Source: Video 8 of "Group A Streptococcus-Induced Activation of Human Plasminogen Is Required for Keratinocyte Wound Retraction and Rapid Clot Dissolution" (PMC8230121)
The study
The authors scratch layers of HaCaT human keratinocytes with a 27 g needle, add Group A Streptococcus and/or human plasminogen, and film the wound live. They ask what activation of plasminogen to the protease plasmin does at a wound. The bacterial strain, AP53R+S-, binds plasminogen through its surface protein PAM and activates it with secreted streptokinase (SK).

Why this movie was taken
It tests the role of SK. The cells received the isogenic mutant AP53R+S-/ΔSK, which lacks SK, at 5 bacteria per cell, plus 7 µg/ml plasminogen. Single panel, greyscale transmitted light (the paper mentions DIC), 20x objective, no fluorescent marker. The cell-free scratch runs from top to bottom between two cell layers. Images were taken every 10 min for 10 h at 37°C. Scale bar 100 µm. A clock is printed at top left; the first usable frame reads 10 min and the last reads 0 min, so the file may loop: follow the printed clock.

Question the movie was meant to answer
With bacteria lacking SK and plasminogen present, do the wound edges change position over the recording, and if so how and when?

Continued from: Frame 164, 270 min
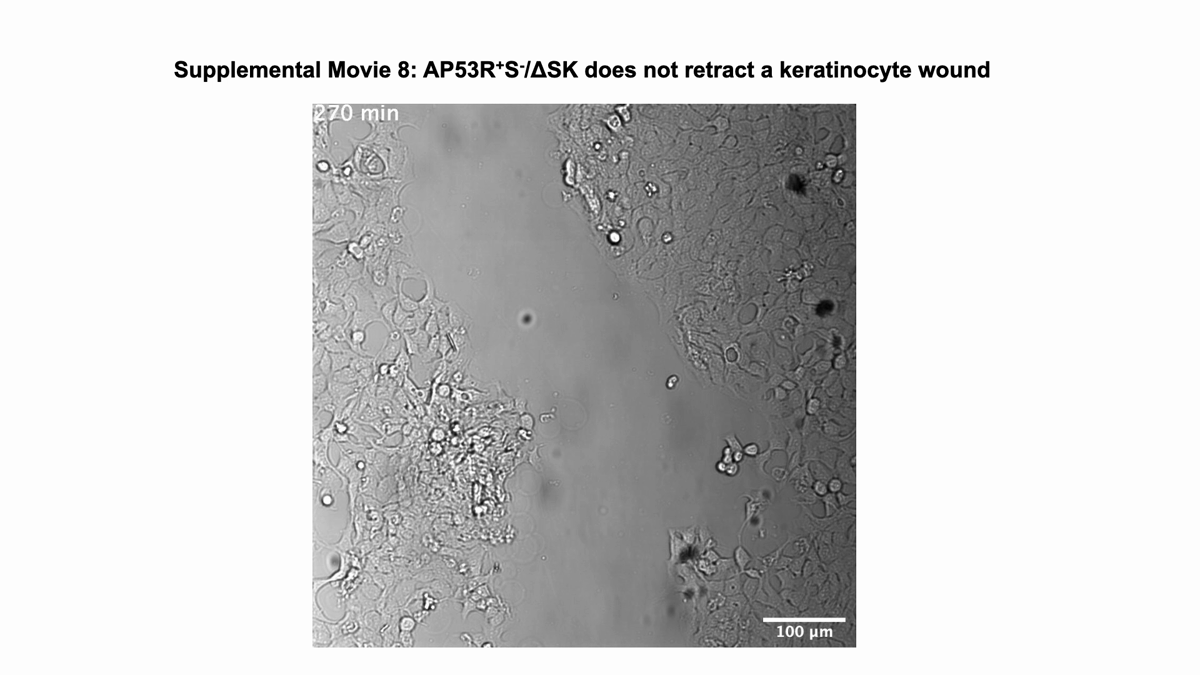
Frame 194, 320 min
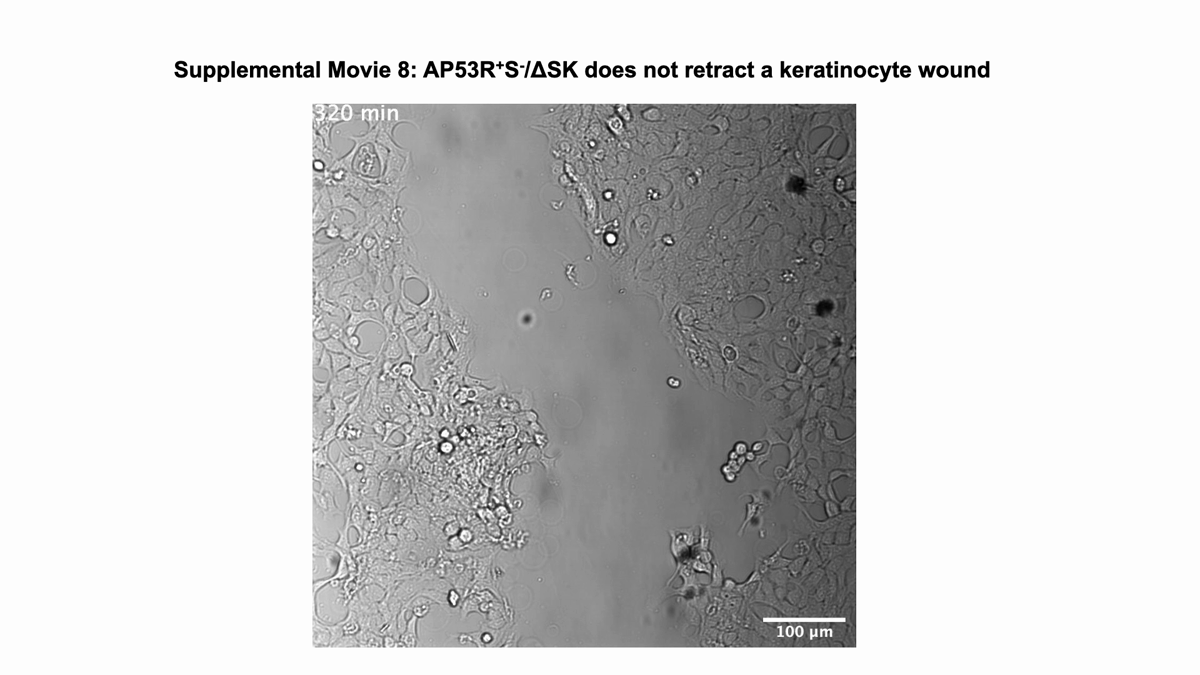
The keratinocytes keep the wound edges anchored, and the left heap is still creeping forward. Its leading rim gains roughly another 10 µm. Just below the bulge a cell extends pointed processes into the gap, clearest at 290–300 min and shorter by 320 min. This is probably edge cells probing bare matrix, with only some protrusions becoming lasting adhesions.

Division is adding cells alongside this movement. At the heap's lower end, a cell rounds up by 290 min and a close pair of round cells replaces it by 310 min. The paired round cells deep in the right sheet have flattened into their neighbours, as daughters do after mitosis, strengthening the earlier suggestion of division.

The right-hand strand instead gathers into a tighter chain of round cells, so poor spreading persists there. Between the lower right flap and the sheet, cells draw out into a curved bridge, evidence of tension borne by attachments at both ends. The previously drifting cell stays put, so it has probably lodged or attached. Neither sheet retracts.

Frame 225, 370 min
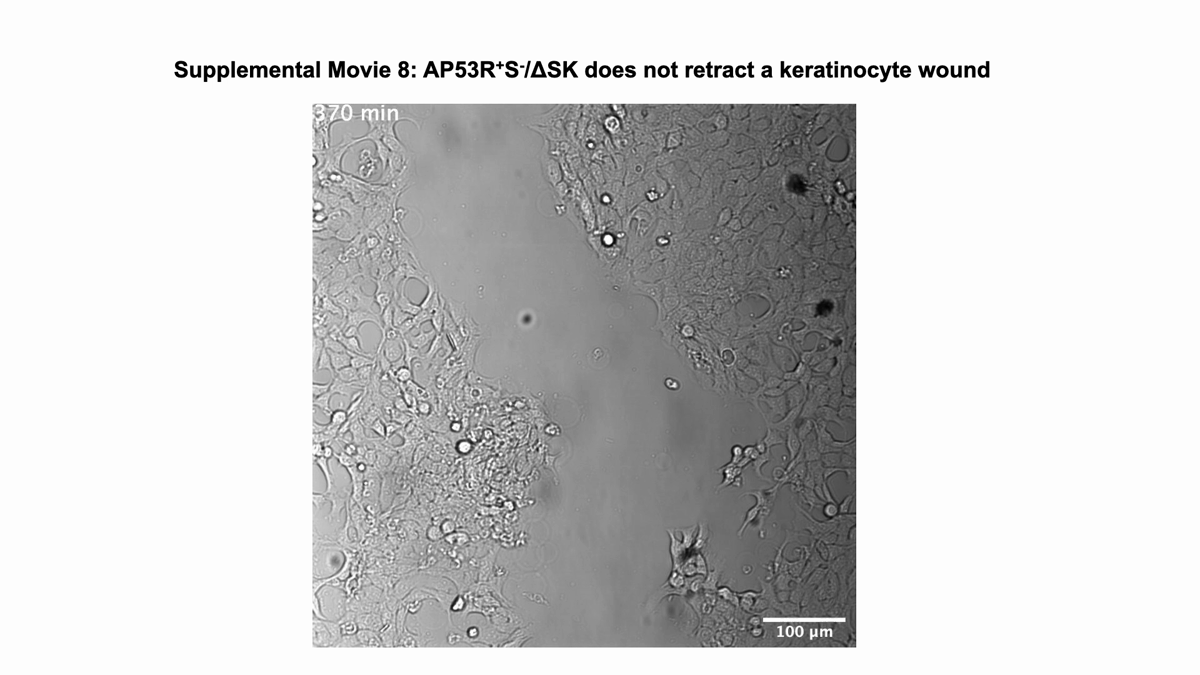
Keratinocytes are extending a thin sheet into the corner between the left margin and the top of the heap. From about 350 min a smooth, curved edge spans it, roughly 10 µm ahead of the former margin. Such an edge suggests lamellae held taut between adhesion points. The heap's leading rim gains at most another 10 µm, mostly by 330 min, then nearly pauses behind a rounded tip cell. The upper right margin creeps forward by 5–10 µm.

In the right-hand strand, spreading now resumes. Its tight chain of round cells loosens by 360 min, and several become flatter and angular with short processes, so they can still form adhesions.

The curved bridge beside the lower right flap is lost between 350 and 360 min, leaving a lumpy chain of cells near the flap. Its sheet-side attachment probably gave way under tension. A cell also rounds up at the right margin by 360 min, through division or loosening. Inside the right sheet several rounded openings now persist, the one that appeared by 260 min being roughly 35 µm across, so cells away from the edge are being drawn apart too.

These losses stay local; neither main sheet retracts.

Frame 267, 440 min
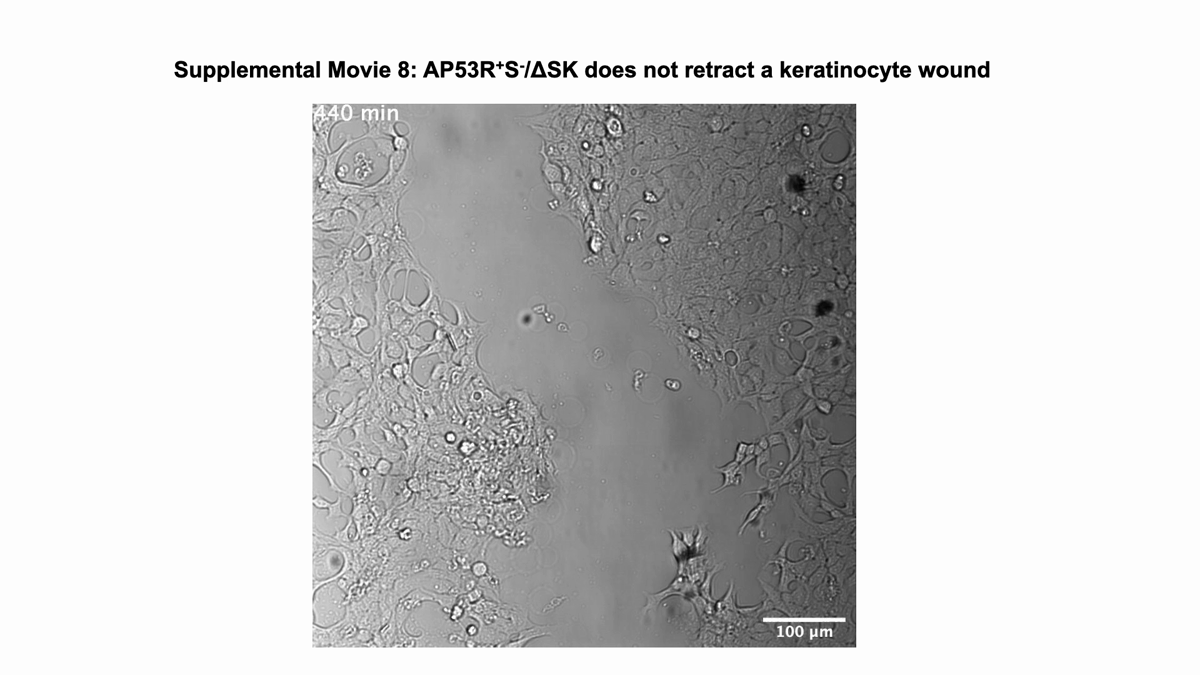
The keratinocytes in both sheets are stretching and pulling on one another while the wound edges hold or creep forward. In the left sheet above the heap, cells draw out into thin, taut strands around rounded openings, one split by a new cell strand from about 400 min. The right sheet shows the same change: its earlier openings persist, and more form in its lower part near the strand, where cells narrow into taut bands. Actomyosin tension between well-anchored points would do this. Slow loss of matrix grip inside the sheets could also open such gaps, but the curved left edge in front stays in place.

The heap's rounded tip cell shrinks back into the rim by 400 min, and its lower flank gains roughly 10 µm. On the right, the fold moves by 5 µm or so and the margin below it by about 10 µm into the gap.

The chain left by the broken bridge becomes angular cells with pointed processes, and cells in the right-hand strand do likewise, so they have probably regained adhesion. New loose cells or fragments in the gap by 440 min have no visible source at either margin. Neither main sheet retracts.

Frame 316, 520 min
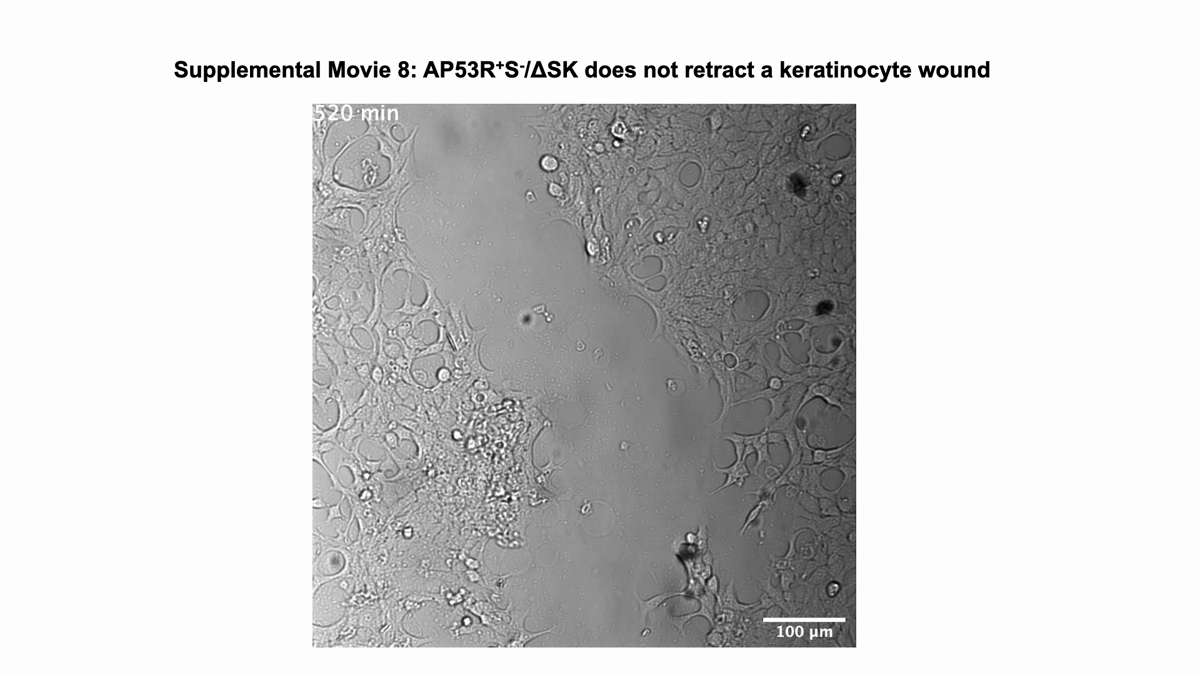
The keratinocyte sheets keep opening from within while their margins largely hold. The right sheet, already perforated in its lower part at 440 min, gains further rounded holes closer to the wound and below the fold, edged by taut cells, and smooth concave arcs form along its wound margin. Cells are probably contracting between the adhesions they keep while adhesions between those points give way. Seeing this in both sheets makes gradual weakening of cell–matrix or cell–cell adhesion more likely. Plasmin made by host activators is a good candidate, since similar holes form in the study's companion wound given plasminogen but no bacteria, so bacterial toxins are not required.

Fine specks build up across the gap. They are probably multiplying streptococci, because the gap of that bacteria-free wound gains no such fine texture.

The left heap reverses some of its earlier advance: its core tightens, and from about 480 min a concave edge spans two retained tips, with its middle roughly 10 µm back. Cells of the folded right rim round up and partly separate, and the lower right flap shrinks into a narrow cluster. These are local losses; neither sheet retracts as a whole.

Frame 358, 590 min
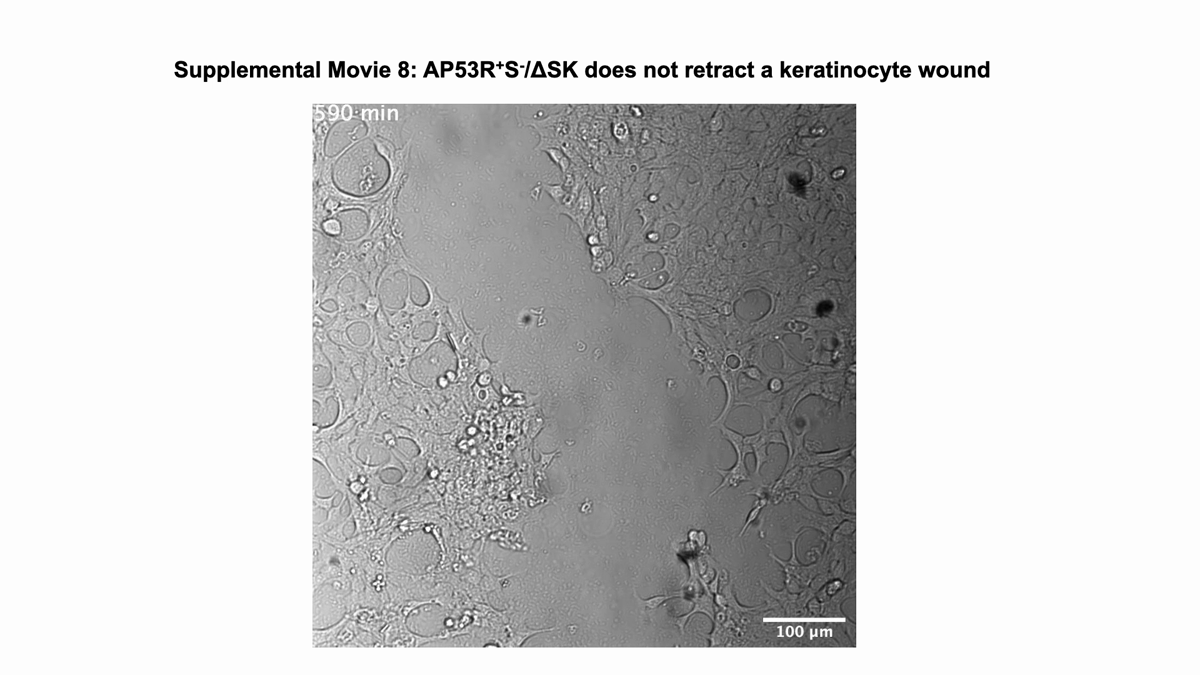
The keratinocyte sheets keep opening internally while their outer edges stay anchored. In the lower left sheet, a rounded opening faintly outlined by 550 min widens to roughly 60–70 µm by 590 min, with cells drawn taut around it. Actomyosin tension has probably outpaced adhesion there, so the gradual weakening suggested at 520 min continues.

Adhesion can still recover: several rounded cells of the folded right rim become angular and grow short processes by 590 min, partly reversing their earlier loss of spreading. Above the left heap, a round cell becomes a touching pair between 580 and 590 min, probably by division. The heap's upper cells round up, but its gap-facing tips barely move, while the lower right flap thins further.

Over these 70 min the edges make no clear further gain, and arcs on the right margin deepen slightly. The ground won earlier is largely kept, so after nearly 10 h the wound is narrower than at the start but still open, with no sheet-wide retraction. That fits bound plasminogen staying largely unactivated without SK, though a comparison with the SK-producing strain is what tests SK's role.

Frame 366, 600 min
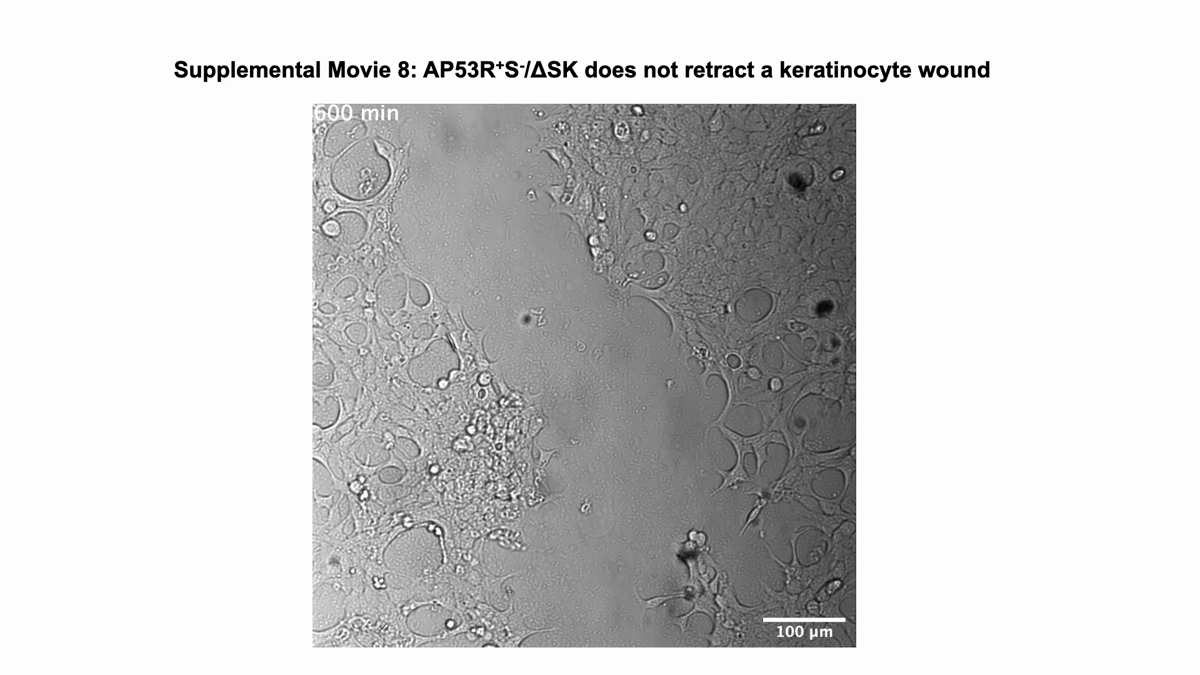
The keratinocyte sheets end the recording still anchored at their outer edges, while tension keeps reshaping openings inside them. The large opening in the lower left sheet becomes slightly rounder and more sharply bordered, and the one beside the upper heap clears further. Cells at these borders probably keep contracting against the adhesions they retain.

In the touching pair above the heap, one cell stays round while the other flattens and stretches along the opening's border. That fits a daughter respreading after the suggested division, or one of two neighbours regaining grip. Some bright cells in the upper heap also look flatter, but its gap-facing tips hold position. A bright cell over the right sheet appears to shift by roughly 35 µm, probably a loosely attached cell drifting.

In these last 10 min neither margin makes a clear move. By 10 h the edges have therefore kept most of the net advance made earlier, without closing the wound and without sheet-wide retraction. Anchorage at the edge largely persists without SK, even as the sheets open internally.

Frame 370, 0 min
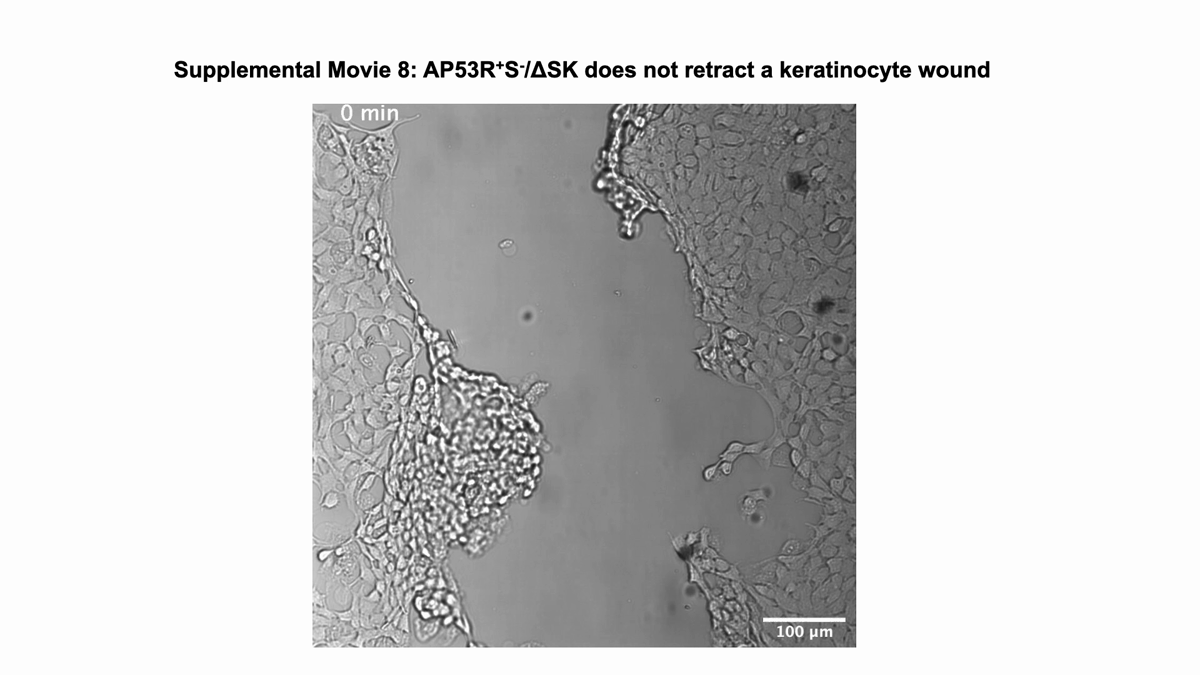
The recording has looped back to its start, so this jump does not mean the keratinocytes re-formed their original sheets. It does allow a direct comparison of 0 with 600 min. Over 10 h the upper right margin gained ground: just below the folded rim its edge ended roughly 100 µm farther into the gap, the fold itself moved about 70 µm, and the bay above the strand partly filled. This probably came from slow crawling plus spreading of the loosened rim, because cells roughly 100 µm behind the edge moved only 15–30 µm. The left heap's rim ends close to where it began, but its tightly packed, refractile cells have become flatter and more dispersed. Above and below the heap, the left margin ends roughly 20–55 µm ahead.

The cost is internal: the right sheet starts nearly continuous, with few small holes, and ends with many large ones. The gap starts almost clear but ends full of fine specks, most likely multiplying streptococci. Thus adhesion weakened inside the sheets, yet without SK the edges show partial advance and no sheet-wide retraction.

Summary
Keratinocytes at a wound balance integrin grip on matrix against actomyosin tension carried through their junctions. Plasmin could tip this toward detachment by digesting matrix, but bacteria lacking SK should leave plasminogen largely unactivated.

Here anchorage won at the edges. First the gap widened by about 5%, until 40 min: a loose right flap recoiled, and the needle-disturbed left heap compacted, its rim drawing back about 35–40 µm by 70–80 min. The heap then re-advanced from about 200 min and was much flatter by 440 min. The upper right margin crept forward from the first hour, quickened between 160 and 270 min below the fold, and by 440 min had gained about 70 µm at the folded rim and 100 µm just below it. The left margin above the heap gained roughly 20–55 µm, mostly between 150 and 370 min.

Cells about 100 µm behind the right edge moved only 15–30 µm, so edge crawling and spreading probably drove these gains more than movement of the whole sheet. Cells rounded, recovered and probably divided throughout. From about 230–270 min holes opened inside both sheets and became large and numerous by 600 min, while the edges held and the wound remained open.

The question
Yes, the edges changed position, mostly inward. After the early widening, the cell-free area shrank by about 30%, from 0.166 mm² at 40 min to 0.115 mm² at 440 min, and the mean width of the upper gap fell from roughly 270 to 170 µm. Advance then stalled. Losses were local: the flap at 20–30 min, the heap's early compaction, and small pullbacks and arcs from about 480 min. Neither sheet retracted as a whole through 600 min, and the wound did not close.

The companion wound given the SK-producing strain and plasminogen behaves oppositely: its gap is steady for about 5 h, then widens until it fills nearly 90% of the field by 600 min. With plasminogen alone, the edges close in partially, as here. Together these fit a need for SK in retraction. Each is one field, so replicates, restored SK and a plasmin activity measurement are still needed; plasmin itself is invisible here. Fine specks that fill the gap after about 400 min are probably streptococci, since the bacteria-free wound gains no such texture.

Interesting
1. The left heap compacts, then disperses into flatter cells (80, 230, 440 min). A heap in the bacteria-free plasminogen wound also flattens, so this needs no bacteria. Cohesion may dominate until outer cells find matrix. I am confident of the shape change, less of the cause. Blocking myosin II or β1 integrin, with live imaging of actin, would separate contraction from spreading.

2. Holes open inside both sheets while the edges hold (about 260–600 min). They also form with plasminogen alone and with bacteria lacking PAM plus plasminogen, but rounded holes like these are not evident with SK-producing bacteria without plasminogen. That points toward plasmin made slowly by host activators rather than toxins; urokinase can supply plasmin to Group A Streptococcus in other work [PMC3701706]. Stretching by advancing edges remains possible, and culture density differs between fields. A urokinase inhibitor or aprotinin, with E-cadherin and fibronectin imaging, would test this.

3. A cluster of left-sheet cells rounds at 130–160 min and mostly respreads by 190 min. This could be reversible injury, brief loss of adhesion or several divisions. I am moderately sure it reverses. A histone reporter with a membrane-integrity dye would distinguish mitosis from damage.

